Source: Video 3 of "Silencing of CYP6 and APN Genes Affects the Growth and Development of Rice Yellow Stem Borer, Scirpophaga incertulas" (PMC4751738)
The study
The authors design 21-nt double-stranded RNAs (dsRNA) against two genes, CYP6 (a cytochrome P450) and APN (aminopeptidase N), of the rice yellow stem borer, Scirpophaga incertulas. They inject dsRNA into cut rice stems (variety TN1) and let larvae feed on them.

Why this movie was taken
To check the specificity of the dsRNAs, they were also given to another rice pest, the pink stem borer (PSB, Sesamia inferens). Labels in the frames read "PSB" and "15th day APN treated": a PSB larva 15 days after the start of feeding on stems injected with yellow stem borer APN dsRNA. One view in a round field, apparently ordinary light; no fluorescence readout is described for this movie. The larva is on a piece of stem beside a ruler (numbers 17 and 18, presumably cm with mm divisions). Recording speed and duration are not stated.

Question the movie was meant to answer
What are the appearance and behaviour of a pink stem borer larva after 15 days on the treated stem?

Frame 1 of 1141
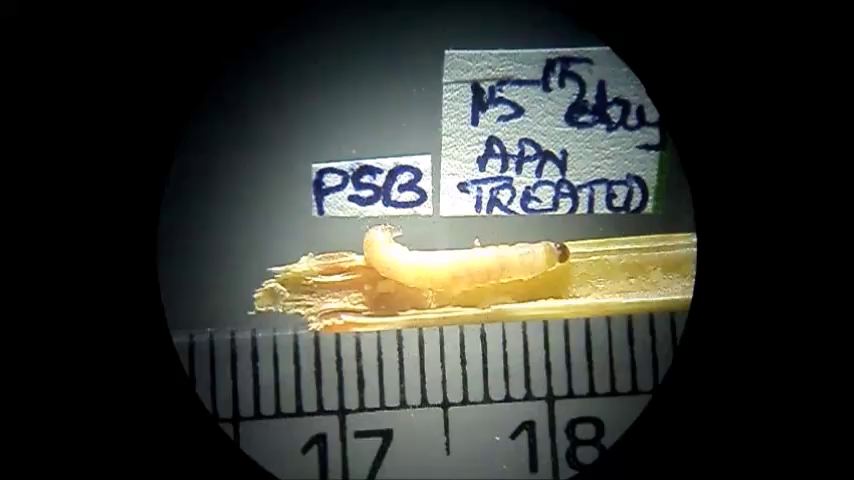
The animal is a pink stem borer caterpillar, a moth larva that tunnels inside rice stems. Its hardened head capsule carries the mandibles that cut plant tissue, and behind it a soft body, kept firm by haemolymph pressure, crawls by waves of muscle contraction. The midgut digests what it swallows. There, aminopeptidase N, known from other caterpillars as an enzyme on the brush border of midgut cells, trims amino acids from peptides.

The stem was loaded with a 21-nt dsRNA matched to the yellow stem borer's APN. If it survives digestion and enters cells, one strand could guide Argonaute to cut matching mRNA. A mismatched pink stem borer transcript should largely escape, so this larva tests whether the effect is specific to one species.

On day 15 the larva lies exposed on the opened stem, with a dark, intact-looking head capsule and a plump, pale, segmented body, its rear end lifted and curled. It is not shrivelled or blackened, which argues against advanced wasting or decay. Against the ruler it is roughly 1 cm long in this curled posture, with a head capsule about 1 mm wide. The untreated day-15 larva in a companion movie is larger, about 1.7 cm with a head capsule near 1.5 mm. With one animal each and no starting ages, this could be stunting or simply a younger larva. One frame cannot show whether it moves, and APN levels are not visible.

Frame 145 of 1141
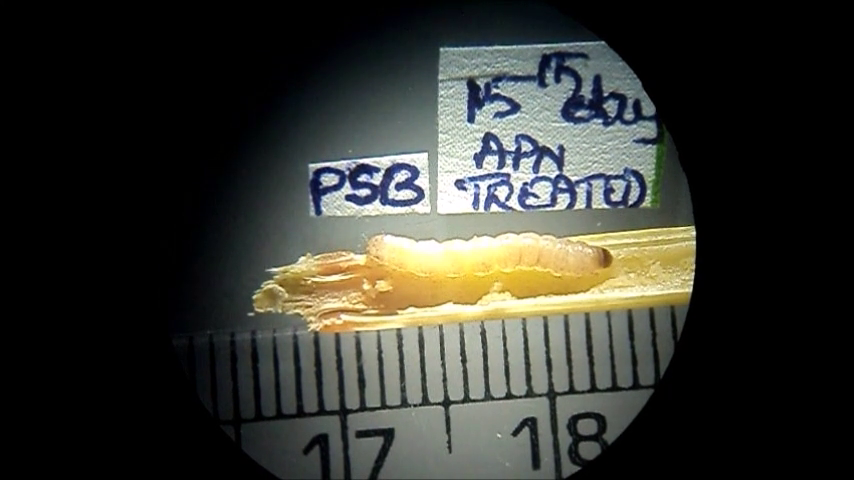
The larva is alive and moving under its own muscle power, since its body changes posture while the stem beneath it stays put. It lowers its curled rear onto the stem and keeps it near the frayed end, probably gripping with its prolegs, though these cannot be made out. The front segments arch and swing the head down to the near wall of the opened stem, then lift it away and straighten forward along the stem. Contraction of longitudinal muscles on one side probably bends the fluid-filled body, and their relaxation, with other muscles squeezing the haemolymph, extends it again.

The sweep looks like searching, with the antennae and mouthpart palps probably testing the surface; no bite is visible. Coordinated bending and recovery show that nerves and muscles still work on day 15, which fits a species-specific dsRNA but does not show that APN is unchanged. Stretched out, the larva measures nearer 1.2 cm, so its earlier curl made it look shorter.

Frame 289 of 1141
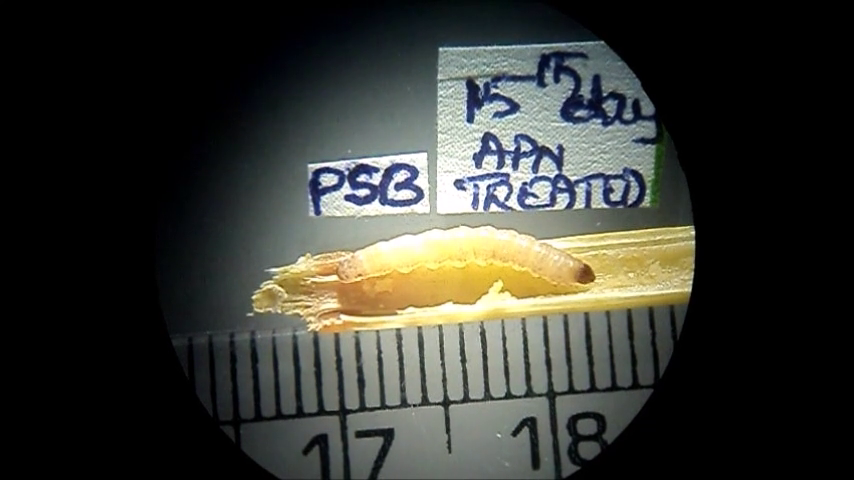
The larva takes a backward step while it explores the opposite side of the stem. It first raises its head and front segments over the far wall. A wave of movement, probably successive segments shortening, then runs from the front segments back along the body, and only when it arrives does the rear let go and resettle about 1.5 mm nearer the frayed end, lower in the hollow. In fly larvae, backward crawling likewise uses contraction waves from head to tail (PMC4637366), so this looks like true reversing rather than a mere change of grip.

From the new footing the larva bends its head down across the far rim and holds it there, then lifts it and swings back into the hollow toward the near wall, with its back arched. These alternating bends need left and right body muscles to take turns, probably under control of the segmental nerve cord. The larva is probably testing for an edge, shelter or food; no bite is visible, and escape from light or exposure is an equally good guess. Sustained, varied movement strengthens the case for working nerves and muscles, but says nothing about feeding or APN in the gut.

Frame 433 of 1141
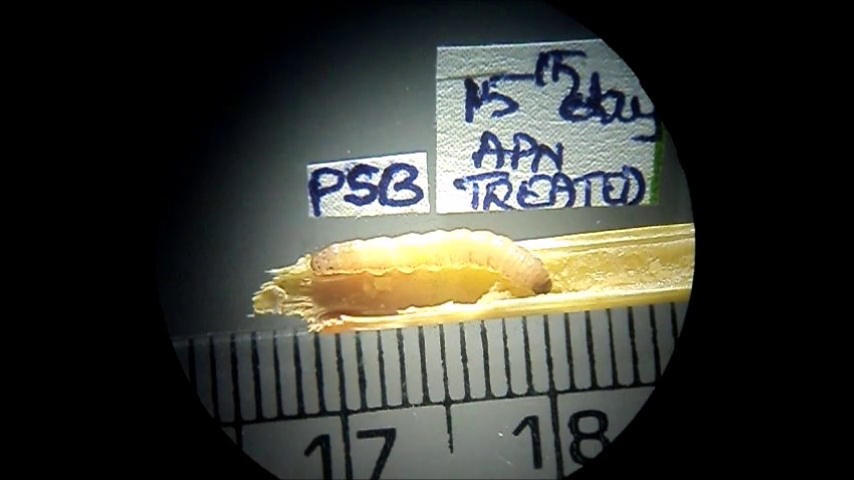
The larva takes a second step backward. It first reaches forward along the hollow and twice bends its head down to the near wall. The second bend is tighter, drawing the head back nearly 3 mm from its farthest reach. The front then partly straightens, and a wave of movement again passes from the front segments toward the tail; when it arrives, late in the interval, the rear moves about 1.3 mm farther onto the frayed end while the head pulls back a little. Prolegs probably release and regrip in turn as the wave passes, each segment being shifted rearward by its muscles.

Repeating the same head-to-tail order makes reversing a patterned movement rather than a slip. Stem-boring larvae would benefit from backing up in tunnels too narrow for turning; here, the larva may be seeking cover or simply bracing for another reach.

Repeated head contact with the wall could be probing or attempted biting, but no mandible action or fresh cut is visible. The body remains plump and coordinated, with no sign of weakening; gut APN remains untested.

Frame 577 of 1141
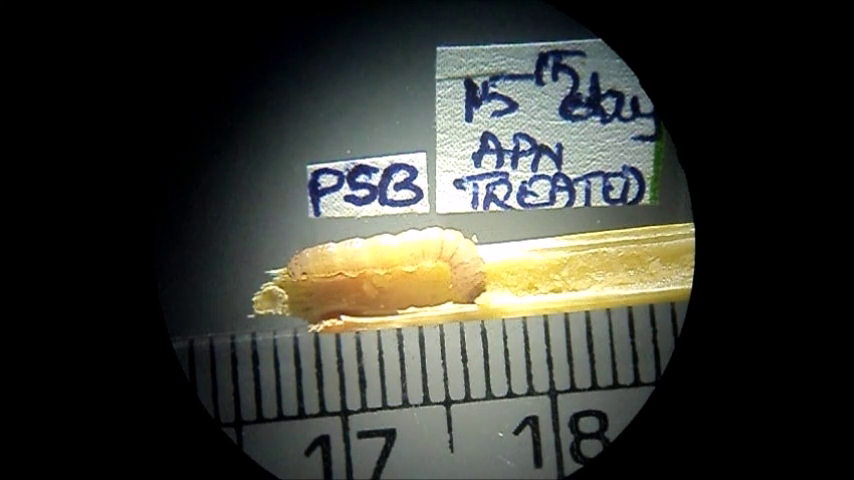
The larva takes a third backward step and then works its head against the stem, breaking loose a piece of plant material. The head bends to the near wall beside a ragged pale flap, probably torn pith, and stays pressed there while a head-to-tail wave of movement passes along the body and the rear moves about 1 mm farther onto the frayed end. Three steps with the same order make true reversing more likely than bracing.

The head then lifts away with a pale piece roughly 0.7 mm across beside it, and the upright tip of the flap is no longer seen. The front segments fold into a tight hook, their skin wrinkling as longitudinal muscles on the inner side of the bend probably shorten. The piece travels with the head for about 1 mm toward the rear, then comes back with it and rests against the wall as the hook partly opens.

The mandibles may have cut the piece free, or it may only have snagged on the head, perhaps on silk. It is not seen to shrink, so displaced tissue hints at working mouthparts without proving feeding. Strength and coordination persist, consistent with little harm from the yellow stem borer dsRNA.

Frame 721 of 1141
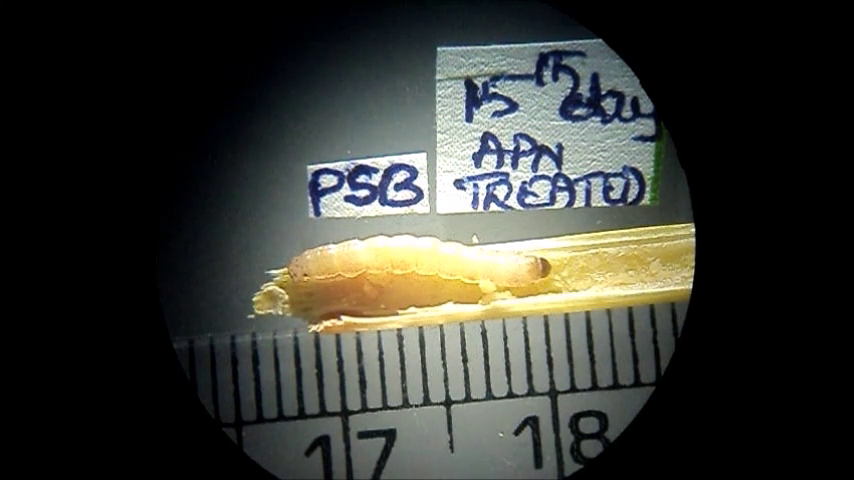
The larva opens its tight hook and extends its front from a rear that now holds still, so the backward stepping has paused. The deep skin folds on the bent segments smooth out as the head moves about 3 mm along the stem, probably because the shortened muscles relax while contraction elsewhere drives haemolymph forward. The rear grip, probably from prolegs, gives this reach something to push against.

The head stays low along the near wall, almost still for part of the time, then rolls, reaches out over the rim and lifts back into line with the stem. This order fits edge-testing better than settled feeding; no chewing is visible.

The piece that the head dragged is left behind on the near wall as a separate rounded lump, so it was displaced rather than eaten. As the front lifts off the rim, a pale lump rises about 0.6 mm and stays standing beside the body, as loose or sticky material would; silk could glue it, but none can be made out. Repeated reaching without evident fatigue still fits little harm from the dsRNA, but APN remains unmeasured.

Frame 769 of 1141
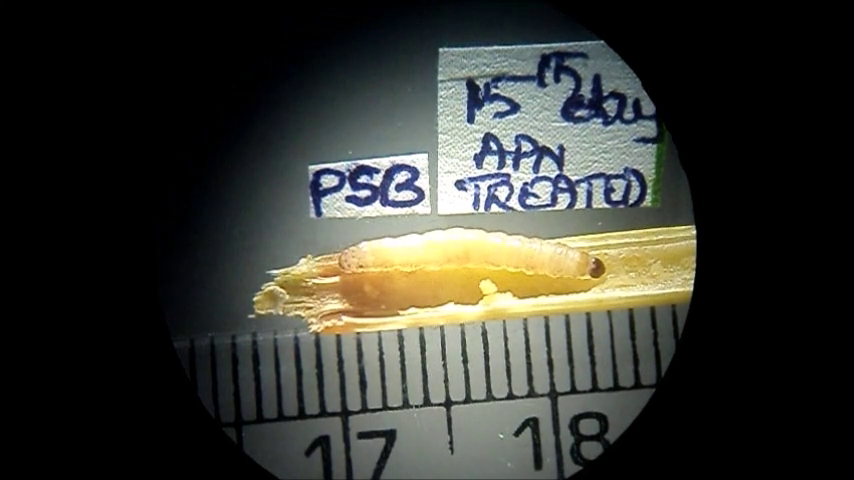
The larva stops reversing and crawls forward, away from the frayed end. Its head first reaches about 1 mm along the hollow while the rear holds. The rear then makes a short step of about 0.6 mm, and a wave of movement runs forward from it until the head advances again. A second wave starts at the tail: the rear lets go and is pulled up quickly by about 1.8 mm, uncovering the torn fibres it had rested on. Head and rear both end roughly 2.4 mm farther on, so this is true locomotion, unlike the earlier reaches from a held rear.

The waves now run from tail to head, the opposite of the backward steps. In other caterpillars, forward crawling starts with contraction at the tail end, and prolegs let go one after another toward the head (PMC12015574). The larva's stretching and shortening fit this, although its prolegs are hidden.

The larva passes the loose pale lump on the near wall and leaves it in place, so it shows no interest in eating it. Reversing the direction of the wave shows good whole-body coordination on day 15, still without evidence about feeding or APN.

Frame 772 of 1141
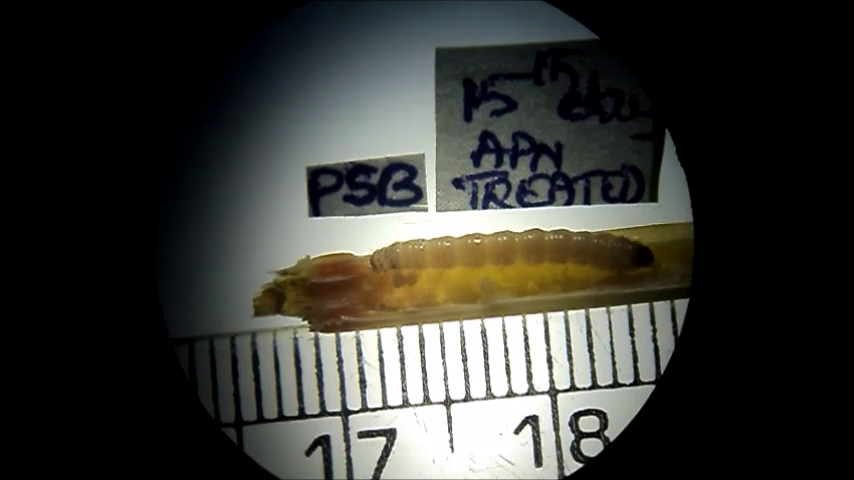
The larva lies farther along the stem, its head about 2 mm and its rear about 1.5 mm farther from the frayed end. It shows no movement just before a recording break, so the crawling that probably carried it there was not filmed. With head and rear both displaced, this is more than a reach, but the length of the gap is unknown. The lump its head left on the near wall is still there, so this clip was filmed after the first.

The body looks darker only because light now comes from behind, so this is not melanisation or death. The segments stand out as regular, rounded bulges, consistent with a cuticle kept taut by haemolymph pressure. Stretched out, the larva measures about 1.3 cm, slightly more than before, which reflects posture rather than growth.

Two dark bodies now show in the hollow below the rear. Two pale loose fragments of similar size and spacing lay about 1.4 mm nearer the frayed end before the break, so these may be the same plant crumbs, dragged forward by the larva and darkened by the back-lighting; frass or prolegs are also possible. Feeding and APN remain untested.

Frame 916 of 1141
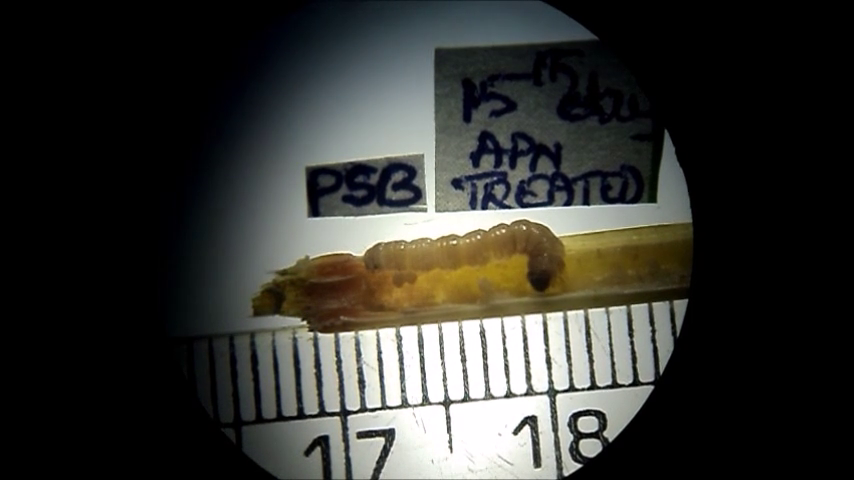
The larva pulls its front end back toward a rear that holds almost still, shortening itself instead of continuing forward. From nearly straight, the head dips to the near wall, then withdraws quickly by about 2 mm as the front segments bend down. The head lingers at the wall with only small shifts, then tucks under in a second fast fold, ending about 5 mm behind its starting reach. Longitudinal muscles on the inner side of the bend probably shorten, while displaced haemolymph swells and arches the middle segments. This repeats the tight hook seen earlier, so hooking is a recurring movement, perhaps probing, bracing or preparing to turn; no biting is visible.

Between the two folds, a brief movement sweeps from the middle segments to the tail, as in the backward steps, but the rear slips back only about 0.3 mm, so this looks like a weak or unfinished reverse step. The two dark bodies stay fixed to the stem, which fits plant crumbs, frass or stem marks, although gripping prolegs would also hold still. Renewed vigorous bending confirms that the darker look was not death. Feeding and APN remain untested.

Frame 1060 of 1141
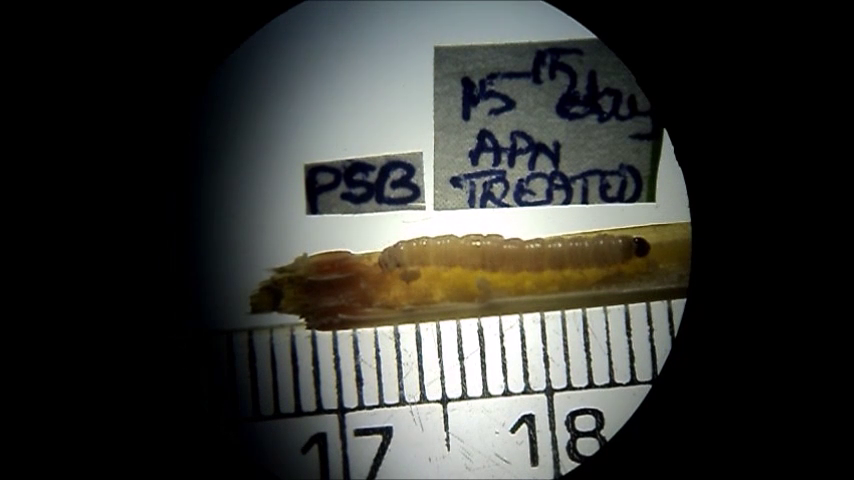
The larva abandons its hook and turns it into a wide search. The head tucks slightly farther under, then the front segments unfold across the near rim and extend past the stem, before swinging back into the hollow and lining up with it. The middle arch flattens and the front lengthens, as expected if inner-side muscles relax while contraction elsewhere drives haemolymph forward. Reaching beyond the rim from a held rear, then returning to the stem, fits edge-testing better than feeding.

Only after the front swings back does the rear come forward about 0.7 mm, and movement spreads forward from it, so a tail-to-head crawling wave has begun. The head ends about 5 mm ahead of its hooked position, but most of this is extension, to roughly 1.3 cm.

The dark bodies below the rear change outline already while the front is reaching out, and shift forward by a fraction of a millimetre as the rear steps. Fixed stem marks are therefore unlikely; loose plant crumbs or frass nudged by the larva fit better, and prolegs remain possible. Strong coordination continues; APN remains untested.

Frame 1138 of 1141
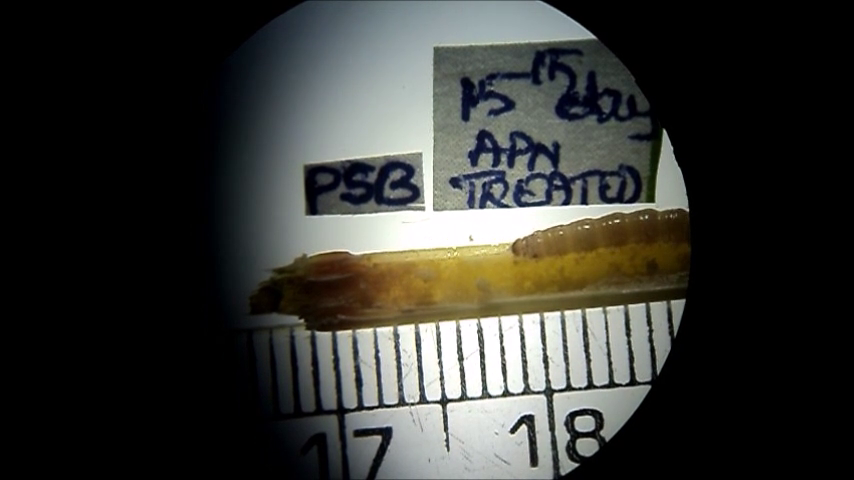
The larva turns its reach into sustained forward crawling, its longest run so far, and its head leaves the view. It first lifts its head to the far rim while the rear holds, then extends along that side. The rear follows in three quick steps of about 1.4, 2.3 and 2.5 mm with pauses between them, roughly 6.3 mm in all. The first two clearly start waves of movement that run forward along the body, so the larva shows the tail-to-head order of caterpillar crawling, with prolegs probably releasing and regripping in turn. The stride lengthens from step to step. The body now rides along the far wall, perhaps seeking cover or an edge.

The dark bodies below the rear are pushed forward about 1 mm, then stop. When the rear pulls away they stay behind as a pale fleck in the hollow, so they were loose material, probably plant crumbs or frass, and not prolegs.

The larva is alive, plump and coordinated on day 15, and an untreated larva in a companion movie crawls with the same tail-to-head waves. This fits little harm from the mismatched dsRNA. The treated larva is smaller, however, and without starting ages, replicates or measurements of APN and feeding, the movie supports specificity but cannot prove it.

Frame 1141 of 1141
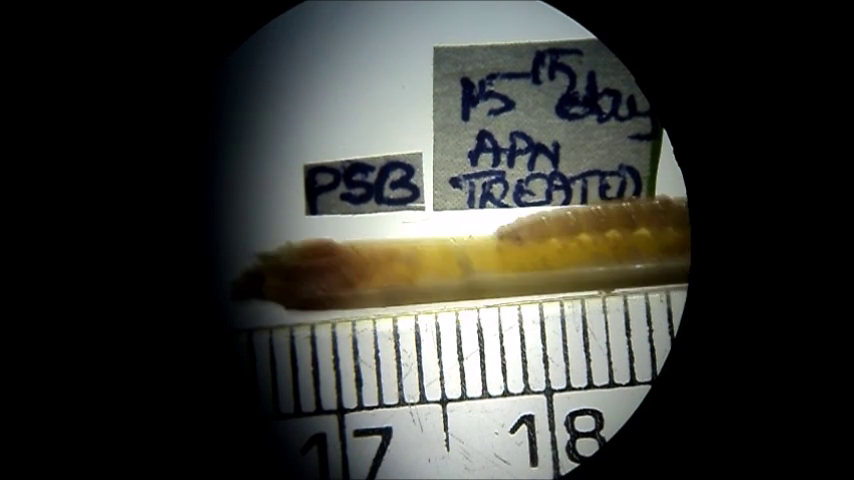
The larva stops advancing along the stem and appears to ride with it as the stem itself moves. In one abrupt jump, stem and larva shift together by about 0.8 mm relative to the ruler, but the distance from the larva's rear to the frayed end stays almost the same, so this is not a backward step. The stem also blurs, as if it has lifted or tilted. The larva's weight, now carried farther along, may have tipped it, but a nudge or a cut in the recording is equally possible.

Pale bumps stand out along the lower edge of the body, roughly one per segment. Side folds of the cuticle are the likelier reading, because a similar scalloped edge showed along most of the body earlier, whereas caterpillars like this one carry abdominal prolegs on only four successive segments plus the last. The larva keeps its place on the displaced stem, which fits a working grip but adds nothing about feeding or APN. The case for specificity still rests on the earlier crawling and bending.

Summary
The pink stem borer larva bends, reaches and crawls as muscles shorten its soft, haemolymph-filled segments in turn, probably with prolegs gripping. Frames are the only times available, as recording speed is not stated. At frame 1 it lies plump with its rear curled up. By frames 145–289 it lowers the rear and swings its head from wall to wall. It reverses in three steps of about 1.5, 1.3 and 1 mm (around frames 217, 423 and 490), each a wave running from the front segments to the tail. It then folds into a tight hook, and its head breaks loose and drags a small piece of plant material without visibly eating it (511–577). It unfolds by frame 721 and crawls forward about 2.4 mm by frame 769, now with tail-to-head waves. After a recording break and a change of lighting (frame 772), it hooks again (916), searches beyond the near rim (1060), then crawls about 6.3 mm forward in three lengthening steps until its head leaves view (1138). At frame 1141 the stem itself shifts, with the larva still on it. Chewing, swallowing and APN activity are never visible.

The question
On day 15 the larva is alive, plump, pale and about 1.2–1.4 cm long when stretched, with a dark, intact-looking head capsule and no visible wasting or blackening (frames 1, 433, 769). It reaches, hooks, reverses and crawls forward with good coordination (frames 433, 769, 916, 1138), so nerves and body muscles work. The movie answers the question about appearance and behaviour clearly for this one larva, except for feeding. In companion movies, an untreated day-15 larva also hooks its head and crawls with tail-to-head waves, so the treated larva's behaviour looks normal. Specificity is answered only partly: the treated larva is smaller than the untreated one (about 1.7 cm), each condition is shown by a single animal, and there is no treated yellow stem borer in these movies and no measurement of starting size, swallowed dsRNA or APN.

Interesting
The larva reverses the direction of its body wave with its direction of travel: head to tail when backing up, tail to head when advancing. Fly larvae do the same (PMC4637366), so the nerve cord probably runs one rhythm in either order. I am confident of the wave directions; what the muscles and prolegs do is inferred. Side-view filming at a known frame rate, in tubes of different widths, would time each proleg.

The larva's head capsule is about 1.0 mm wide, against roughly 1.5 mm in the untreated larva and 1.4 mm in a larva given CYP6 dsRNA (about 2 cm long). Because head capsules grow only at moults, it is probably about one moult behind. It could have started younger, or its growth could be slowed by APN loss or poor food in the cut stem. The size difference is clear for these animals, the cause unknown. Head-capsule width, weight and moults in replicated, age-matched controls, with qPCR of its own APN, would separate these.

The stem is reddish-brown near the frayed end (frames 1, 433, 916). This could be oxidised phenolics from wounding, microbial rot or borer feeding; in maize, pink stem borer feeding and wounding both induce phenolic defences (PMC8292465). I am unsure which applies. Compare injected stems with and without larvae, and culture or stain the tissue.

